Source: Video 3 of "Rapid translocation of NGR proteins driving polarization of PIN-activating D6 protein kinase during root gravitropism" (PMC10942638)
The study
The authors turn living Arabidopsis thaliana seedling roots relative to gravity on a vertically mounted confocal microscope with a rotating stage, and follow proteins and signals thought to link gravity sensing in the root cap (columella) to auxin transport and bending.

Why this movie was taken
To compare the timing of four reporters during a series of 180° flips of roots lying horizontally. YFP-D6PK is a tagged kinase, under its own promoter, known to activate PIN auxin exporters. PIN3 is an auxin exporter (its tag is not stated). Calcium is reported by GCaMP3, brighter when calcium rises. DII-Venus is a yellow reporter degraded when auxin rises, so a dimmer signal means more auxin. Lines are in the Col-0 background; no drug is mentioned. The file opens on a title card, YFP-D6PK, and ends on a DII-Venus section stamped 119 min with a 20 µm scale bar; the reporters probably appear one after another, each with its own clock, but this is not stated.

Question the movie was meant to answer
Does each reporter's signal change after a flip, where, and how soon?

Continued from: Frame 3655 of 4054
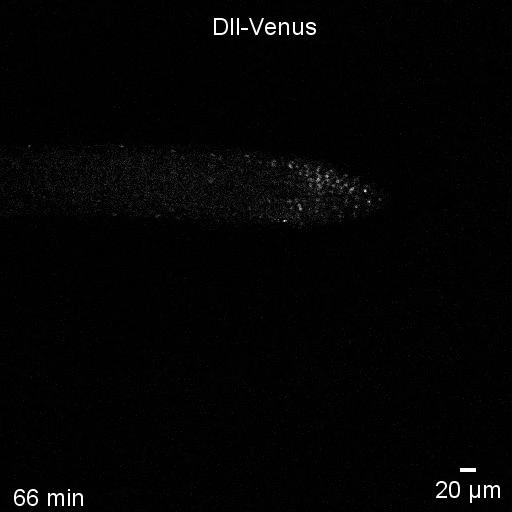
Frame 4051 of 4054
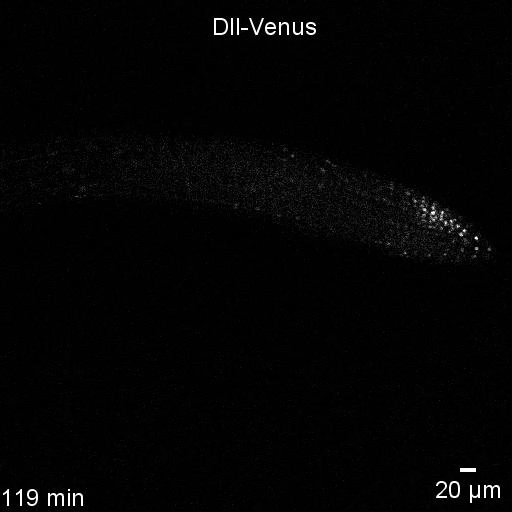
The root is now bending clearly, and its auxin asymmetry persists as it bends. Between 66 and 119 min DII-Venus brightens further in nuclei along the convex flank, from the cap to the young meristem, while the concave flank keeps only faint, scattered nuclei. Rising signal this late makes bleaching an even weaker explanation. Auxin probably stays low in the convex flank, sparing newly made reporter, while higher auxin on the concave flank keeps degrading it and slows elongation there.

The tip advances at about 2.8 µm/min and moves some 65 µm toward the concave flank, progressively faster as it points more that way. Curvature spreads through tissue hundreds of micrometres behind the bright nuclei, probably the elongation zone, and older tissue arches the other way.

No turn occurs here. With the tip tilted only about 20°, gravity should still stimulate the columella. In earlier work auxin evened out nearer 45°; that stage is not reached, nor is a second reversal tested.

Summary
Columella cells sense gravity as statoliths settle. From other work, this biases PIN-mediated auxin export toward the lower flank, where auxin slows elongation and the root bends. Five roots sample parts of this chain. In the first (0–40 min; turns at 14–15 and 29–30 min), D6PK on columella side membranes first travels with the root, then leaves one flank and reappears on the other, always toward the same orientation. In the second (0–64 min), PIN3 stays on largely the same membranes through turns at 22–23 and 44–45 min. In the third, turns at 3–4, 31–32 and 70–71 min bring a quick two-sided calcium rise, then a one-sided signal in the outer tissues by about 8, 37 and 76 min, always on the flank facing the same way. In the fourth, with 20 µM NPA, turns at 2–3, 30–31 and 70–71 min bring no such reversal by 132 min. In the fifth, DII-Venus falls on one flank and rises on the other, reversing in the cap by about 28 min and beside the meristem after about 50 min; by 119 min the root has bent toward the flank that lost it, as expected if auxin rose there.

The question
Largely. D6PK fades from the carried-over side within about 6–8 min of a turn and appears on the opposite, presumably lower, side from 7–8 min (frames 190–491). In another movie of the study, tagged D6PK makes this shift within 9 min in wild type but not in *ngr1/2/3* roots. PIN3 shows no wholesale relocation for 19–21 min after a turn (frames 764–1072), though small polarity shifts could be missed. Calcium asymmetry reverses in the outer tissues about 3–6 min after each of three turns (frames 1205–1240, 1415–1457, 1709–1751). DII-Venus reverses over tens of minutes (frames 3158–3655), but no turn is seen, so its delay is uncertain. D6PK and calcium change in the same few minutes, and different roots, sensitivities and reporter lags prevent ordering them. Nor does timing show that D6PK is required: earlier work found no significant root gravitropic defect in *d6pk* mutants (PMC6035267).

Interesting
1. With NPA, the same tissue flank stays somewhat brighter beside the meristem through three turns, whereas in the untreated root the lead passes to the newly oriented flank each time (frames 2080–3053). Calcium asymmetry probably needs PIN export. I am moderately confident, from one treated root without a mock control. Whether NPA spares the quick two-sided rise is doubtful: it was small at the first turn, and at the next two it barely decayed, as a focus shift would give. A ratiometric sensor and mock controls would test both.

2. Calcium asymmetry fades within about 20–40 min of a turn, whereas DII-Venus asymmetry strengthens to 119 min (frames 1702, 1963, 4051). Calcium signalling may adapt while auxin stays uneven; lower-side calcium sparks likewise decline to equality by 45–60 min (PMC9176234). Confidence is low to moderate, since the roots differ. Imaging a ratiometric calcium sensor and auxin reporter in one root would help.

3. After the third turn, the tip keeps its earlier offset until about 90 min, about 15 min after calcium has reversed, and turns only when the calcium difference is nearly gone (frames 1711–1963). Elongating cells may carry earlier growth differences forward. Confidence is low, because the shift is only 4–5 µm. Tracking cell elongation on both flanks alongside calcium would test this.

